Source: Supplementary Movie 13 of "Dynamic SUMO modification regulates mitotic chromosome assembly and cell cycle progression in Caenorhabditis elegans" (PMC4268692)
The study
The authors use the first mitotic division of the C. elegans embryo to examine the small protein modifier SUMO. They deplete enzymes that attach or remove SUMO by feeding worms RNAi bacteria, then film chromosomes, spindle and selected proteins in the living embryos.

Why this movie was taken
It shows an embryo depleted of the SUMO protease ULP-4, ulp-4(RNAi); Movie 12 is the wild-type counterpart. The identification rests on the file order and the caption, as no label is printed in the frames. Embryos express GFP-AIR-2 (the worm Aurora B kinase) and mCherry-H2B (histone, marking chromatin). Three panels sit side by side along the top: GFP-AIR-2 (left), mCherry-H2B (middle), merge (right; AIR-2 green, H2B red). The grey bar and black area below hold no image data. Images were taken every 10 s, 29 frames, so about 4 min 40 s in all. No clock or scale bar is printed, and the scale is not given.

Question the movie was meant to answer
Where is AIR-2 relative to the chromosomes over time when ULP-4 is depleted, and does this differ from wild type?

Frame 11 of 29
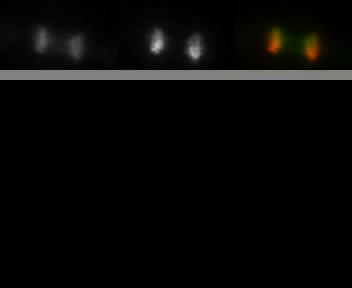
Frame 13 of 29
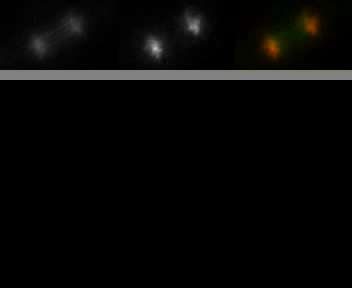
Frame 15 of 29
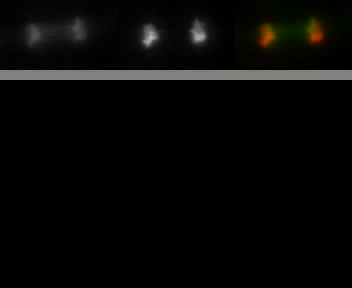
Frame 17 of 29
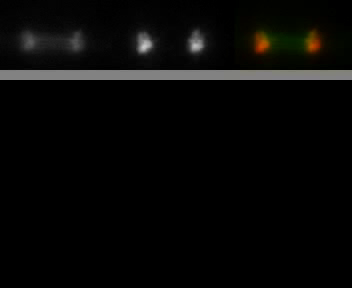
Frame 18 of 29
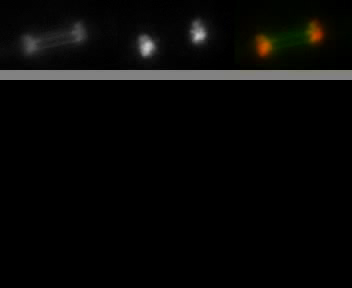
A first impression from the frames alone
Spindle tilt follows a regular, damped rhythm of about 60 s that lasts nearly to the end of the movie. The notes describe separate swings, but together they form one oscillation. By eye, tilt is extreme in one direction at about frames 13, 19 and 25 and in the other at about frames 10, 16, 22 and 28, so each cycle takes about six frames. The peak-to-peak swing shrinks from roughly 40° to roughly 13° around a nearly constant mean tilt of about 10°. In published normal one-cell embryos, cortical dynein rocks the posterior pole with a period of roughly 20-30 s, mostly in early to mid anaphase. A 60 s rhythm still visible about 230 s after separation would therefore be slow and long-lived. My inference is that ULP-4 loss may alter cortical force turnover, microtubule dynamics or spindle stiffness. Aliasing is possible at 10 s sampling, but 60 s could then come only from periods such as 12 or 8.6 s, not from 20-30 s. This is one embryo with hand-read positions.

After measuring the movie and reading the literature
Spindle rocking is real; its slowness probably isn't
In the one ULP-4-depleted embryo filmed here the separating chromosomes rock in a regular, fading rhythm of six frames per cycle, but the one normal embryo filmed in the same format rocks every 4.4 frames, and the paper's faster measurements give about 20 to 27 seconds, so the apparent 60 seconds probably reflects a wrong frame interval.

The test that would settle this, logged frame times, could not be run, and the second ulp-4(RNAi) embryo opened (Movie 7) did not give a significant rhythm (p 0.105). What follows rests on one ULP-4-depleted and one wild-type embryo, plus the paper's plotted traces.

In the one-cell worm embryo, cortical motors rock the spindle during anaphase. The first reader saw rocking after ULP-4 loss and proposed that it was unusually slow and long-lived. The rhythm is real: 6.03 +/- 0.04 frames per cycle, swings falling from 43.5 to 12.6 degrees, beyond any of 600 surrogates. It survives dropping every second frame.

The interpretation fails at the control. Wild-type Movie 12, same strain and format, also shows damped rocking, at 4.4 frames, to its last frames. At 10 s per frame that is 44 s, against 17.6 s in published wild type. The paper's traces, sampled every 5 s, give by eye about 20 s for wild type and 27 s for ulp-4. Both genotypes agree with these if a frame is about 4.5 s, and a 20 s rhythm sampled at 10 s could not look like 4.4 frames.

Chromatin decondensation is an independent clock that needs no scale. In Movie 12 it reaches 1.5-fold expansion about 26 frames after onset, but in wild-type Movie 6 after about 12. At 10 s per frame only Movie 6 fits the roughly 130 s of Fig. 1f. Separation curves are mixed: Movie 12 against Movie 1 (0.36-0.48) and Movie 13 against Movie 7 (0.40-0.60) favour a shorter interval; Movie 12 against Movie 6 (0.66-0.90) favours it weakly; and Movie 13 matches Fig. 1e at 10 s if pixels are 0.215 micrometres, which I assumed. The best fit to Movie 1 wild type is 4.4 frames too, though not significant (p 0.27).

I infer, and have not shown, that Movies 12 and 13 have a mis-stated interval (about 75%). A genuinely slow session in both embryos is the main rival (about 15%); a slowing to 60 s by ULP-4 loss alone is unlikely (about 7%).

The authors already state and plot larger oscillations in ulp-4(RNAi). What is left is a ratio: 1.36 between the two movies and about 1.35 in the plot, one embryo or trace each. Softer microtubules in zyg-8(RNAi) also give larger, slower rocking, so a modest slowing is plausible, but its cause is untested. Centrosomes filmed at 1 s in several embryos per genotype, with recorded timestamps, would decide it.

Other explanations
(a) Correct 10 s interval, both embryos slow (cool, compressed or light-stressed): about 15%. For: covers Movies 12 and 13 together, including late decondensation in Movie 12, and Movie 1's weak 4.4-frame fit. Against: needs more than 2-fold slowing of several processes; temperature was not found in the Methods passages read. (b) ULP-4 loss alone slows rocking to 60 s: about 7%. For: caption, clean fit, Fig. 1e match. Against: wild-type Movie 12 is also slow, and Supp. Fig. 2a shows about 27 s for ulp-4. (c) Aliasing of 8.6 or 12 s rocking: about 3%; faster than any published value found. (d) Tracking, drift or repeated frames: <2%; rigid drift cannot change tilt. Separate and compatible with the main reading: a modest lengthening in ulp-4 (ratio 1.36), one embryo against one.

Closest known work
PMC4268692 (source, opened) is nearest: same perturbation, larger damped rocking, about 27 s. PMC13712525 (opened): wild-type C. elegans 56.8 +/- 7.1 mHz, 5.8 +/- 1.4 rocking cycles, maximum angle change 26.8 +/- 11.7 deg; no SUMO perturbation; the 43.5 deg here is about 1.4 SD above. PMC13340844 (opened): zyg-8(RNAi) gives larger, slower rocking through softer microtubules; spd-2(RNAi) lowers frequency 11%. PMC6214656 (opened): cortical RGS-7 enhances oscillations; no period taken. One search on ULP-4 and rocking gave nothing beyond the source. Left as new: only the unremarked ratio of periods.

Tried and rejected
Movie 7 period as support: dropped; its best fit of 2.8 frames (R2 0.84-0.89, 11 points) is matched by 10.5% of surrogates and could be a 15.6 s alias. Movies 6 and 1: no significant period (p 0.77 and 0.27). Long duration as a mutant feature: rejected, as Movie 12 decay is 10-19 frames with wide error and its rocking also reaches the last frames. Scale-free separation stretching: poorly constrained, 0.24-1.2 in wild type. Tracking error and chance for Movie 13: excluded. Earlier visual statement that Movie 12 chromatin stays compact for 30 frames: corrected by measurement, it starts to expand at about frame 28. Movie 13 does not decondense by frame 29 (area 303 against 201-336 before), which fits late exit at either interval.

